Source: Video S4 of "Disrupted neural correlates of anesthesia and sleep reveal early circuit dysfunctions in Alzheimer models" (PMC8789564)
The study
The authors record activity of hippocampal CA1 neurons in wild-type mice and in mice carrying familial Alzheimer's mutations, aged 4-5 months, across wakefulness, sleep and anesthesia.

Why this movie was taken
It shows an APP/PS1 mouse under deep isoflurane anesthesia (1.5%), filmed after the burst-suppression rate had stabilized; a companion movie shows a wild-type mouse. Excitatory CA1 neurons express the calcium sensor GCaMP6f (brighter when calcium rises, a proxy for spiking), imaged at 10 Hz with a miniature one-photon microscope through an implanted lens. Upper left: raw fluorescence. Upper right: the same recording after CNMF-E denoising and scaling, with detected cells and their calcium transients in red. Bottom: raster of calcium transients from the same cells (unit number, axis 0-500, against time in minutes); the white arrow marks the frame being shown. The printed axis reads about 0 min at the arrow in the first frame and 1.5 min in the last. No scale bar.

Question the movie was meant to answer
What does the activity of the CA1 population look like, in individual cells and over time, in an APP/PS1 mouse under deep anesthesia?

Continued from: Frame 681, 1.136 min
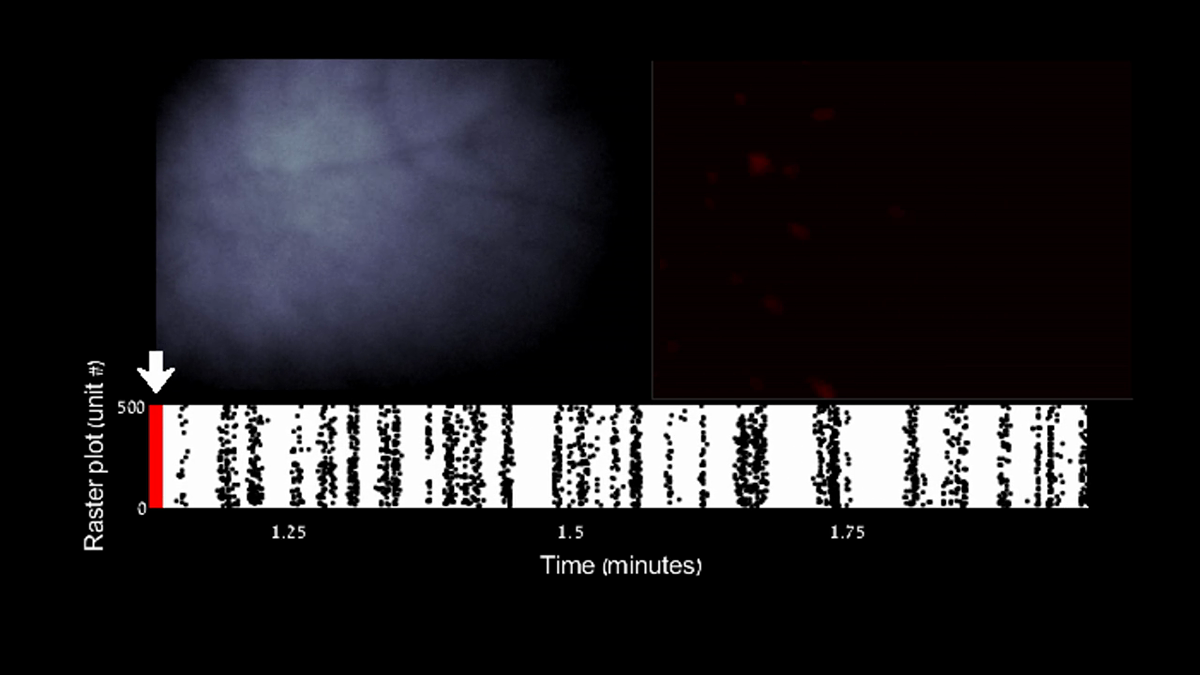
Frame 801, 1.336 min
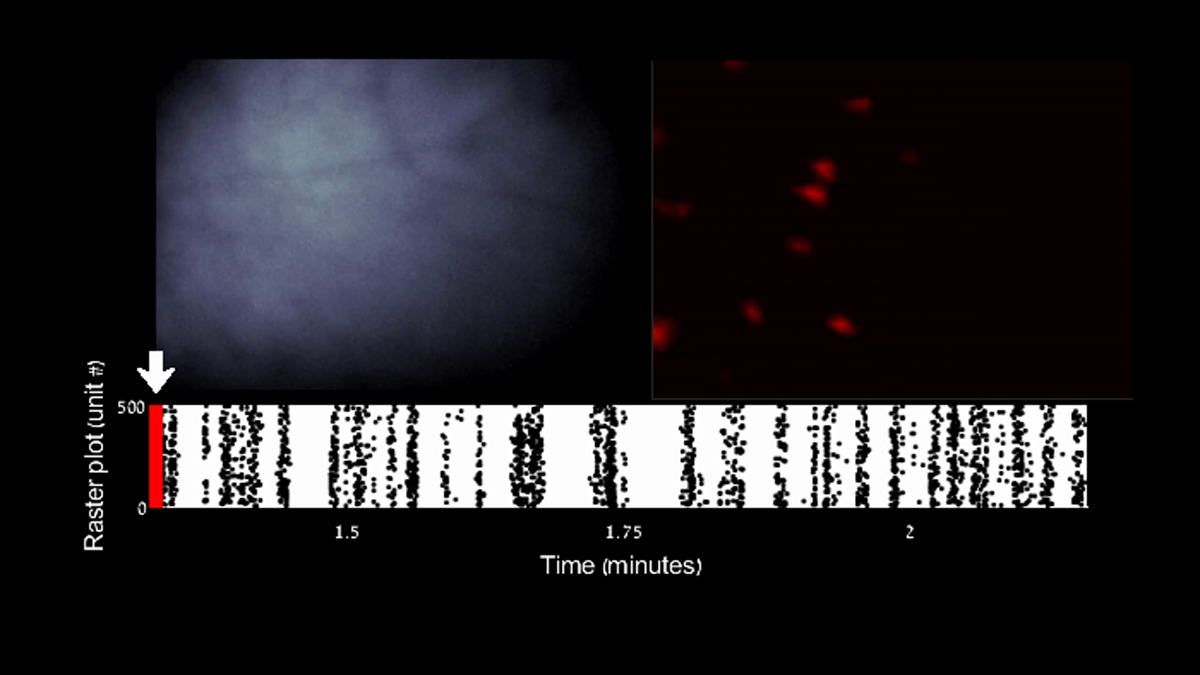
CA1 keeps cycling between collective discharge and silence, with about six events over these 12 s and no sustained scattered stretch. The first, near 1.16 min, recruits only about ten cells and fails to ignite the rest; silence lies on both sides of it. Fuller bursts follow near 1.20 and 1.23 min, each lighting about three dozen cells or more, the strongest also visible in the raw view, and the second gives way to no detectable activity within about a second. A weaker event near 1.26 min recruits up to two dozen cells and collapses to silence again.

Two further discharges then come in quick succession, peaking near 1.296 and 1.316 min, with a brief silence between them. The second is the stronger, with more than 40 cells, and only about ten cells clearly join both, as many as chance predicts. These are therefore two recruitments rather than one long discharge. Silence can come before either a weak or a strong event, so continuous local build-up is not required to ignite a burst; an abrupt shared volley, probably from CA3 or entorhinal cortex, fits better.

The population fell silent again before this moment. The roughly ten cells glowing now are therefore not residual, and with a raster band starting just ahead they are probably its first recruits. Whether this rhythm is altered by APP/PS1 still needs the wild-type comparison.

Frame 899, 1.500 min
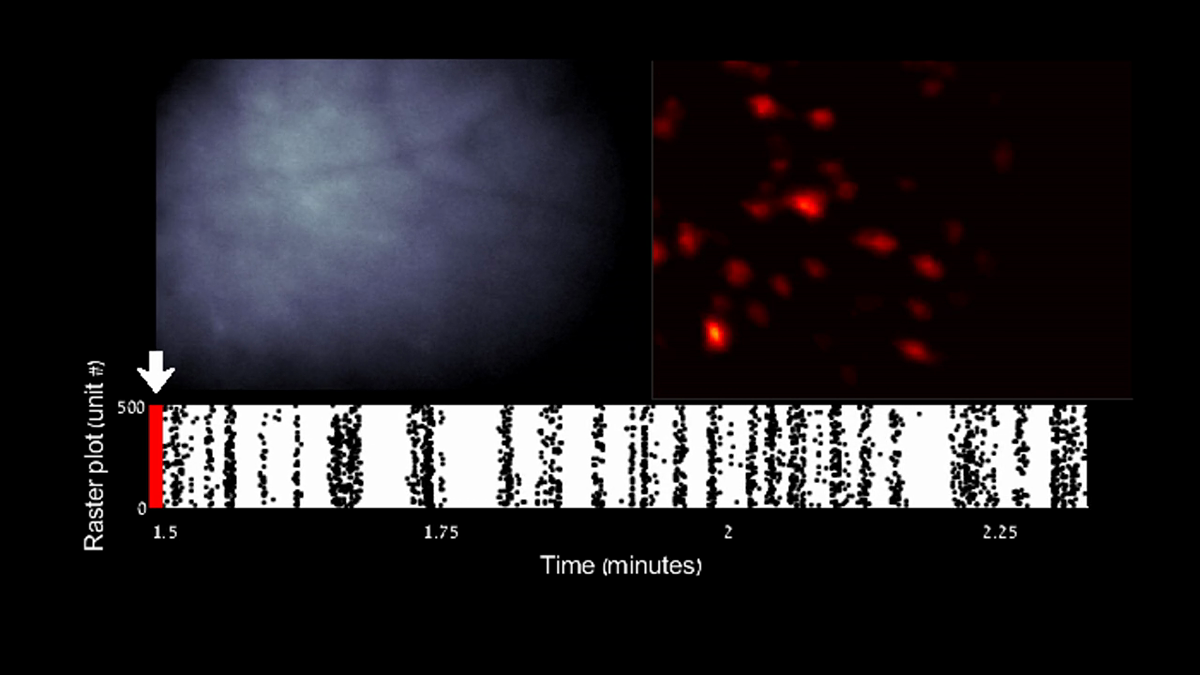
CA1 is still in burst suppression as the movie ends, and this stretch separates how many cells join a discharge from how tightly they fire together. The cells lit at the last note do lead into a burst, which flares twice between 1.34 and 1.357 min and draws in about 70 cells. After a second of silence a weak event follows near 1.383 min, then a discharge at 1.40 min. That one nearly dies away within half a second and revives, peaking near 1.423 min in largely different bright cells, before near silence.

About 0.6 s after the population goes quiet, the most compact burst of this stretch arrives at 1.453 min. Fifty or more cells are lit at one instant and the raw fluorescence is at its brightest here, yet its total of about 65 cells is no larger than the double-flared burst's. Synchrony has tightened rather than recruitment widened. Few cells are individually very bright, which may mean few spikes per cell, though the display scaling limits that reading.

About 1.8 s without detectable activity follows, whereas the longer discharge was followed by a much shorter lull. Pause length therefore does not simply track how long the preceding discharge lasted; the timing of shared input or inhibition probably matters too. About 30 cells glow now in a fresh burst arising from silence, and the raster shows bands continuing beyond 2.25 min. Deep anesthesia thus leaves this APP/PS1 CA1 intermittently synchronized with shifting participants; any mutation effect requires the wild-type movie.

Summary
CA1 pyramidal cells are driven by CA3 and entorhinal input and restrained by interneurons. Under deep isoflurane this population repeatedly falls silent, then discharges together. No cell is detectably active at 0.027 min; bursts follow at 0.057 min and, more strongly, near 0.095 min. Nearly 40 collective events occur in 90 s, typically about 2 s apart but not as a fixed rhythm, and about a quarter of the movie shows no active cell. A strong burst recruits roughly 15–33% of the cells that can be told apart, usually one calcium transient each, staggered over hundreds of milliseconds. Most bursts end within about 1–2 s, probably through prolonged inhibition, afterhyperpolarization and synaptic depression.

Less synchronized firing fills stretches near 0.30–0.38 and 0.91–1.0 min, with two neighbouring cells flaring at 0.334 min. A 3 s discharge near 0.46–0.51 min draws in about half the cells, the burst at 1.453 min lights more than 50 at once, and a fresh burst is under way at 1.500 min. No steady travelling front appears, and consecutive bursts share cells little more often than chance. Shared input reaching cells of varying excitability fits this, but no input was recorded, and spread faster than the imaging, as in rat neocortex [PMC7835516], cannot be excluded.

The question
In this mouse, CA1 under deep anesthesia is neither silent nor continuously active. Most transients fall into brief population bursts separated by quiet gaps, with intermittent scattered firing. The movie answers the descriptive question clearly for timing: the raster and the cell view agree. It answers only partly for single cells, because denoising, scaling and 10 Hz imaging hide single spikes and fine order. The companion wild-type movie also shows bursts, but smaller and rarer: no active cell is seen in over 60% of frames against about 25% here, the longest silence is 5.6 s against 3.0 s, and each resolvable cell gives roughly 2 transients per minute against 6. Both movies are scaled separately and show one mouse each, so this supports, but cannot prove, a mutation effect.

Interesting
1. Bright cells change within a burst (around 0.084, 0.468 and 1.423 min), yet the order in which cells light does not repeat from burst to burst. This fits repeated volleys reaching whichever cells are near threshold better than a fixed sequence. In mouse cortex, too, isoflurane bursts mix new and recalled neurons [PMC13333928]. I am confident of the turnover, less of its cause; faster imaging with CA3 or entorhinal recording would test it.

2. Scattered firing recurs under nominally constant anesthetic. CA1 may switch between two network states, or anesthetic depth may drift. The diffuse raw glow rose after the first scattered stretch but not with the second, so it is no simple marker of that state. I am confident of the pattern, moderately confident it is not simple lightening. Simultaneous LFP, EEG and breathing records could separate these, as could silencing CA3 or entorhinal input.

3. Some cells join far more bursts than others, up to about 22 of 30 large ones, a wider spread than chance sharing predicts. They may be persistently excitable. My confidence is low, because brighter cells are also easier to detect. A link to plaques would be a guess: a proposed clustering of hyperactive neurons near plaques has not always been replicated [PMC8651654]. Registered cells, corrected for brightness, with plaque mapping and wild-type mice, would test it.

